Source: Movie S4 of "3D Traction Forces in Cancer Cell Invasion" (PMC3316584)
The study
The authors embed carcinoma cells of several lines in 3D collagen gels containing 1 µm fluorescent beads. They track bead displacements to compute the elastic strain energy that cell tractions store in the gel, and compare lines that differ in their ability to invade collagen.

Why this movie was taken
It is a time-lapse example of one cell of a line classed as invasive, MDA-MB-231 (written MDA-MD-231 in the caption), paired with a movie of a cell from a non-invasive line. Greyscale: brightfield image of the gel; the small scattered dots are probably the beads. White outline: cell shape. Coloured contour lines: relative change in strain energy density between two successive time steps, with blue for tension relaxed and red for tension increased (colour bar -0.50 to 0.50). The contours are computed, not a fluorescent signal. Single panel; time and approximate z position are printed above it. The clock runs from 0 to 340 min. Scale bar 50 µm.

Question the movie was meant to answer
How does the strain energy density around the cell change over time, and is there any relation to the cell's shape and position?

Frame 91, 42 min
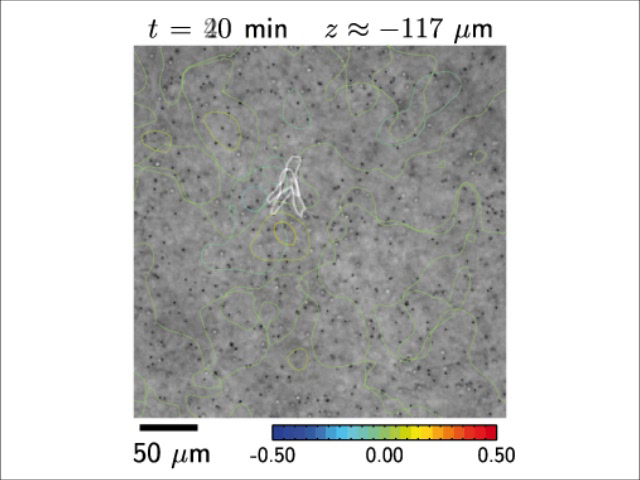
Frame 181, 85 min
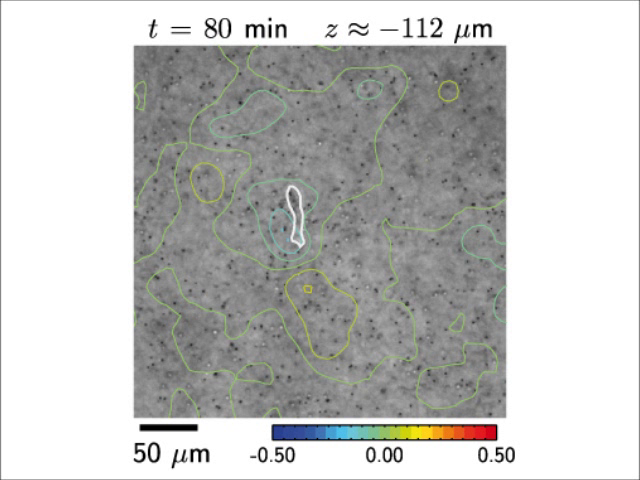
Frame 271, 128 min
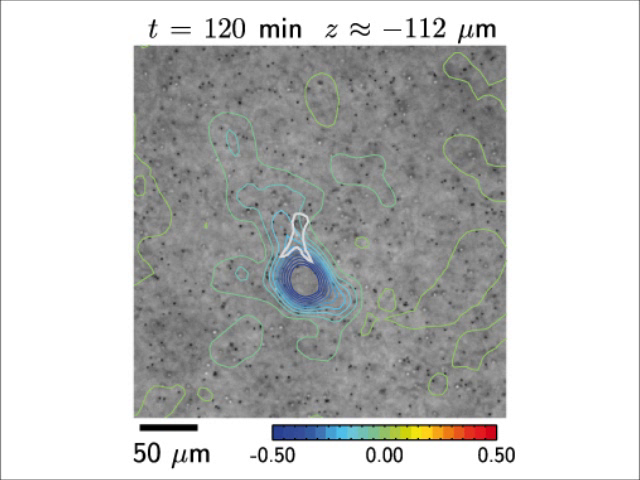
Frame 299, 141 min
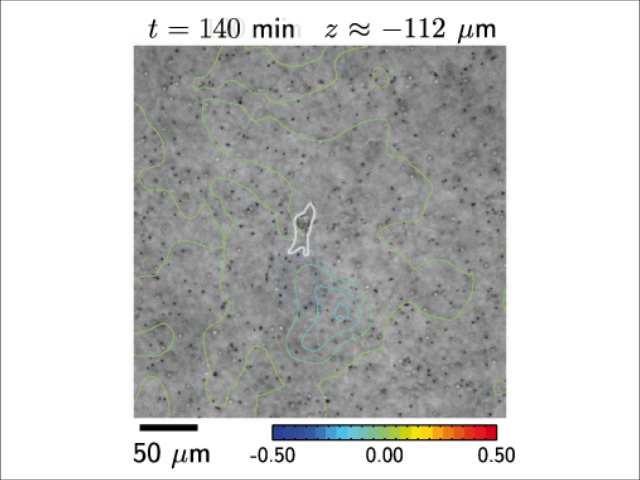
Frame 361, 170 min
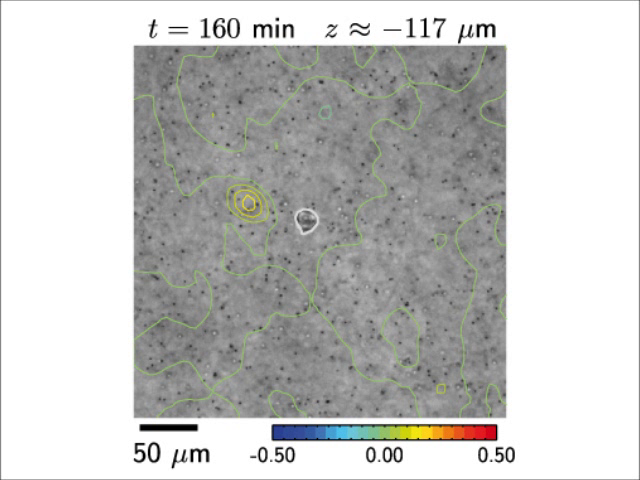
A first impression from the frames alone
One fixed gel spot gains strain in three successive maps as the cell approaches, then releases in a single step. Seen: the weak gains ahead in the 60, 80 and 100 min maps peak within about 12 µm of each other in the gel although the cell advances, and the off-scale relaxation at 120 min is centred on nearly the same spot. The notes report each gain as ahead of the cell but not that the place is constant. Inference: the cell may reel itself toward one distant anchor over about 60 min until a grip, fibril or contraction fails, a load-and-fail cycle like a motor-clutch at tissue scale. The front withdraws in the release step and the cell then rounds, so failure of this anchor could trigger loss of polarity.

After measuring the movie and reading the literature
Repeated weak gel strain gains, then sudden release
In one crawling breast cancer cell, three weak tension gains were mapped at about the same gel spot before a large release there, but tracking the gel did not show it being pulled in step by step, and it sprang back on both sides of the cell at release.

The decisive test, 3D bead displacement or strain energy at the fixed spot over time, cannot be run from this movie. What follows rests on one event in one cell and on an in-plane substitute.

The reader saw that weak strain gains ahead of an advancing, forked cell kept peaking at one place in the gel and that a large release followed there. That holds: the 60, 80 and 100 min peaks and the 120 min release lie within about 12 µm while the tip advances about 30 µm. But the gains are faint, similar rings occur far away, and beads are 24 µm apart on average, so the mesh may fix part of the location.

Reeling toward one anchor predicts that the gel ahead is drawn in step by step. Bead tracking in the brightfield image shows inward motion of 0.91 µm in the first 20 min and about 0.3 µm more by 60 min, then -0.01, +0.04 and +0.01 µm over the three gain intervals, then recoil of 0.58 and 0.43 µm. At hot spots elsewhere in the movie the same measure has the right sign for 6 of 8 gains and 4 of 4 losses, including 3 of 4 weak gains, mostly near 2 SD; here it sees 0 of 3. That weakens the proposal without excluding small or out-of-plane loading. The measure also fails on the strong 320 min gain, and its rank correlation with published energy is weak (-0.40, although Pearson is -0.76).

Published total energy is flat from 60 to 120 min, then halves. Gel behind the cell relaxes meanwhile, so energy must be gained somewhere: some shift to the front is plausible. The recoil at release is similar in other directions (+0.53 against +0.44 µm), which fits a cell-wide loss of contraction or grip better than one anchor failing. Mechanism is untested. Release and retreat share one 20-min interval, so their order is unknown, and rounding cannot be tied to the release.

Two other gain-gain-loss runs occur in this cell within 20-29 µm, and a single gain then off-scale release at one spot in the non-invasive cell.

The paper plots every map and describes persistence, and tension cycles in the non-invasive cell, not the fixed spot. Pull, release and retraction in 3D matrix is known. What is left is a modest single-cell detail.

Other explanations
1. Reeling toward one anchor until it fails (first reader), about 0.2. For: three co-located gains then release; energy balance above; two more runs of gain, gain, loss at a site in this cell (160/180->200 within about 20 µm; 260/280->300 within about 29 µm; coordinates). Against: 0 of 3 gains show inward motion, total energy is flat, recoil is not specific to the spot.
2. Mesh locking (same large-response elements, 24 µm spacing) or contour noise producing the constant location, about 0.22 as main cause; may also contribute to the others. For: spacing exceeds scatter; Movie S3 gain and release centroids coincide to the pixel. Against: other hot spots lie elsewhere. Deciding test, the raw tetrahedra, is not available.
3. The release is a tracking error, about 0.03. Against: independent brightfield tracking sees broad recoil; energy stays low afterward.
4. Release triggers rounding: cannot tell. Release and backward shift share one interval (outline y 228-261 -> 203-255).

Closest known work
Nearest: PMC4499882 (opened, passages): epithelial cohorts in 3D matrix pull, then frequently release their grip or relax, with extension followed by retraction. Same: pull, release, retract. Differs: collective, no fixed-spot series.
PMC3316584 (source, opened): plots the maps, reports persistence.
PMC9395190 (opened, passages): single cells in cell-derived matrix, contraction-extension cycles of about 8 min at front and back.
PMC2764386 (opened, passages): fibroblast extension, attachment, retraction and fibre release in collagen.
PMC9098560 (opened, passages): bladder cancer cells push and pull collagen.
PMC9523704 (opened, passages): stepwise protrusion forces, seconds to minutes.
Left as new: only the co-location of three weak gains with the release site, in one cell. Not found in 8 searches, which cover titles and abstracts only.

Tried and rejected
In-plane strain at the site relative to 140 min falls 66.8, 34.6, 23.0, 15.2 e-5 (60-120 min); not decisive, since the reference is not force-free and the strain is 2D. Summing contour levels as stored load: rejected, since denominators differ between maps. An invasive-only effect: rejected, as A-431 shows gain then off-scale release at one spot, where tracking sees loading (-0.69) and recoil (+0.50 µm). 'Early tension simply held', my first wording: withdrawn, because energy falls from 20 to 60 min. Not possible here: 3D strain energy at the fixed spot, finer time sampling, a second invasive cell. Movies S1 and S2 not opened (no time-lapse strain maps). A check ran out of memory.

